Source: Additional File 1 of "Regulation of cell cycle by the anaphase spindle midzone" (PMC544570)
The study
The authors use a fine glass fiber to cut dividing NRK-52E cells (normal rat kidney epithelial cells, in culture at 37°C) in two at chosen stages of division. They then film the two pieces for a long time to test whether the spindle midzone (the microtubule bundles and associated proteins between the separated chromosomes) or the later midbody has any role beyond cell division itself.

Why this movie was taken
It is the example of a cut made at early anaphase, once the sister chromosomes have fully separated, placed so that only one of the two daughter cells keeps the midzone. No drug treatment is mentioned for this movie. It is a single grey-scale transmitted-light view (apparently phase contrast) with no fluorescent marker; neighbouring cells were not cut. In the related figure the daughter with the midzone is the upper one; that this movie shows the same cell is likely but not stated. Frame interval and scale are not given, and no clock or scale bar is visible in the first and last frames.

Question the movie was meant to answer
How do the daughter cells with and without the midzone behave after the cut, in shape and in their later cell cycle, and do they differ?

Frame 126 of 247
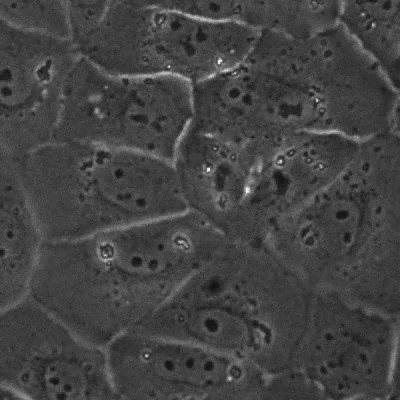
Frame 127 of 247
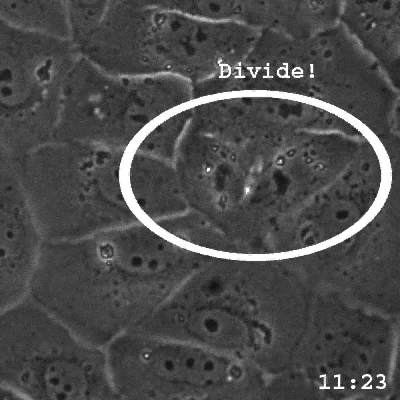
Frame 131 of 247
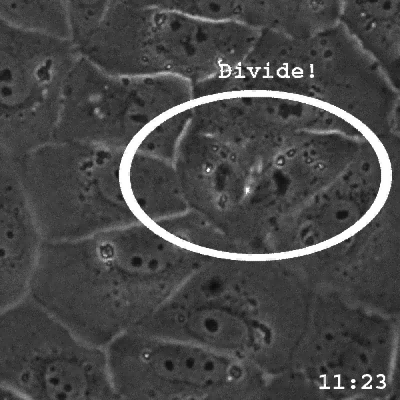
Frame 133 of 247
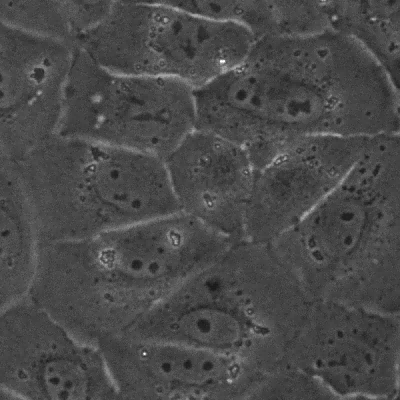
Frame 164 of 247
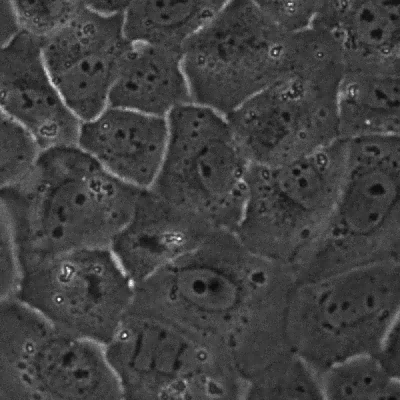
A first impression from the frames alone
Large cycle lag between cut sisters despite similar nuclear recovery and similar spread area. The frames show the upper daughter separating chromosomes by 11:23 and the lower by 23:08. Both survived, rebuilt nuclei and kept a shared border, and an uncut cell beside the lower daughter divided while it waited. Local inhibition is therefore unlikely. It is inference that loss of midzone signals slowed G1 or S. Cutting injury, lost cytoplasm, an unequal share of organelles, or chance in a single pair fit equally well. The later successful division shows a delay, not a permanent block.

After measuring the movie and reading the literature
Cut-cell half without midzone divides twelve hours late
After one dividing cell was cut in two, the half thought to keep the material between the separating chromosomes divided again after about 11 hours and the other after about 23 hours, which is the result this movie was published to show, although one uncut neighbour in the same field was also very slow.

Two things must be said first. Which half holds the midzone was not marked in this live cell, and cell volume and cycle phase cannot be read from phase contrast. And the one local control that could be run split: of two uncut neighbours followed from birth, one divided after about 9 h and one stayed undivided for about 20 h to the end of the movie.

The long lag itself is real in this one pair. The upper half breaks down its nucleus at frames 122-123 and separates chromosomes at frame 126, stamped 11:23. The lower half is one continuous cell, including at frames 79-87 where inclusions briefly suggest two cells, and separates chromosomes at frame 231, stamped 23:08. The figure gives 10:41 and 22:16 for what look like the same images, shifting zero but not the lag.

The premise of equal recovery is half right. Both nuclei re-form, but the lower half spreads less than its sister at seven of seven times, 0.47 to 0.85 of its area. Nuclear sizes are rough: two hand readings differ by up to 40%. The premise that local inhibition is unlikely is too strong, because the slow uncut neighbour lies against the pair.

The best explanation remains that of the authors, but mainly because of data outside the movie. Only the upper half keeps a contracted cut edge. In eight pairs, mean interphase was 721 min with the midzone and 1444 without, more than double the sister's in five; sharing the midzone (4 of 4), trimming a late daughter (5 of 5) and removing the midbody (9 of 9) caused no delay. The other movie, a telophase cut, shows a 110-min lag as expected. Trimming was not done in anaphase, so size and midzone are not separated in the same kind of cut. I give the midzone account about 0.6 for the set and 0.4 for this pair.

The source states this result, with these very times, in the movie legend, and shows it in Figure 2 and Table 1; all five figures were viewed. Opened papers on failed cytokinesis, midbody uptake and size-dependent G1 concern related but different situations. What is left is small: a smaller spread area and one slow uncut neighbour, each from a single field, which limit what this movie can show alone but do not overturn the paper's counts.

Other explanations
(1) Smaller size or confinement of the lower half. FOR: area ratio 0.47-0.85, 7 of 7 times; small birth volume goes with longer G1 in HT29 and HeLa (PMC6095894). AGAINST: 5 of 5 trimmed daughters normal, but trimmed at the end of cytokinesis; area is not volume. About 0.2.
(2) Crowding, local conditions, or a spontaneous slow state shared by cells in this field. FOR: uncut right neighbour undivided for about 20 h, touching both halves' territory. AGAINST: the left neighbour's daughter, also touching the lower half, divided in about 9 h; the paper's 66 controls average 611 min, SEM 16, implying SD about 130 min (inference). How controls that never divided were treated is not stated. About 0.2. The first reader's statement that local inhibition is unlikely is therefore too strong.
(3) Unequal cutting injury or stress. Not measured. AGAINST: 4 of 4 midzone-sharing and 9 of 9 telophase cuts normal. About 0.1.
(4) Unequal cytoplasm or organelles. FOR: most bright vesicles lie in the upper half. Untested. About 0.1.
(5) Mis-tracking or repeated frames: excluded by checks for order and stamped times. Below 0.02.

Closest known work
Nearest: PMC544570 (opened), the source, with the same observation and interpretation; nothing of the lag itself is left as new. Left over: the smaller spread of the lower half and the slow uncut neighbour, each n = 1. PMC554097 (opened by search terms): failed cytokinesis causes no intrinsic G1 arrest in fibroblasts; no cutting or midzone removal. PMC6639393 (opened by search terms): internalised midbodies raise proliferation in HeLa and MDA-MB-231; later structure, gain not loss. PMC6095894 (opened by search terms): smaller birth volume, longer G1; supports rival 1. PMC6706241 (abstract only): midzone Aurora B and mitotic exit.

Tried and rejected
Automatic nuclear contour: scattered two-fold, not used. Second hand reading of nuclei: smaller than the first, cut the upper/lower contrast at f120 from about 2.0 to about 1.5. Suspected division of the lower half f79-87: vesicles and an inclusion beside one nucleus. Frame number as clock: rejected. Pixel matching of figure to movie: figure files not in the sandbox, match is by eye. Search for centrosome-surgery and stress work: no matching paper found. Searches on midzone and next G1 entry: only the source.

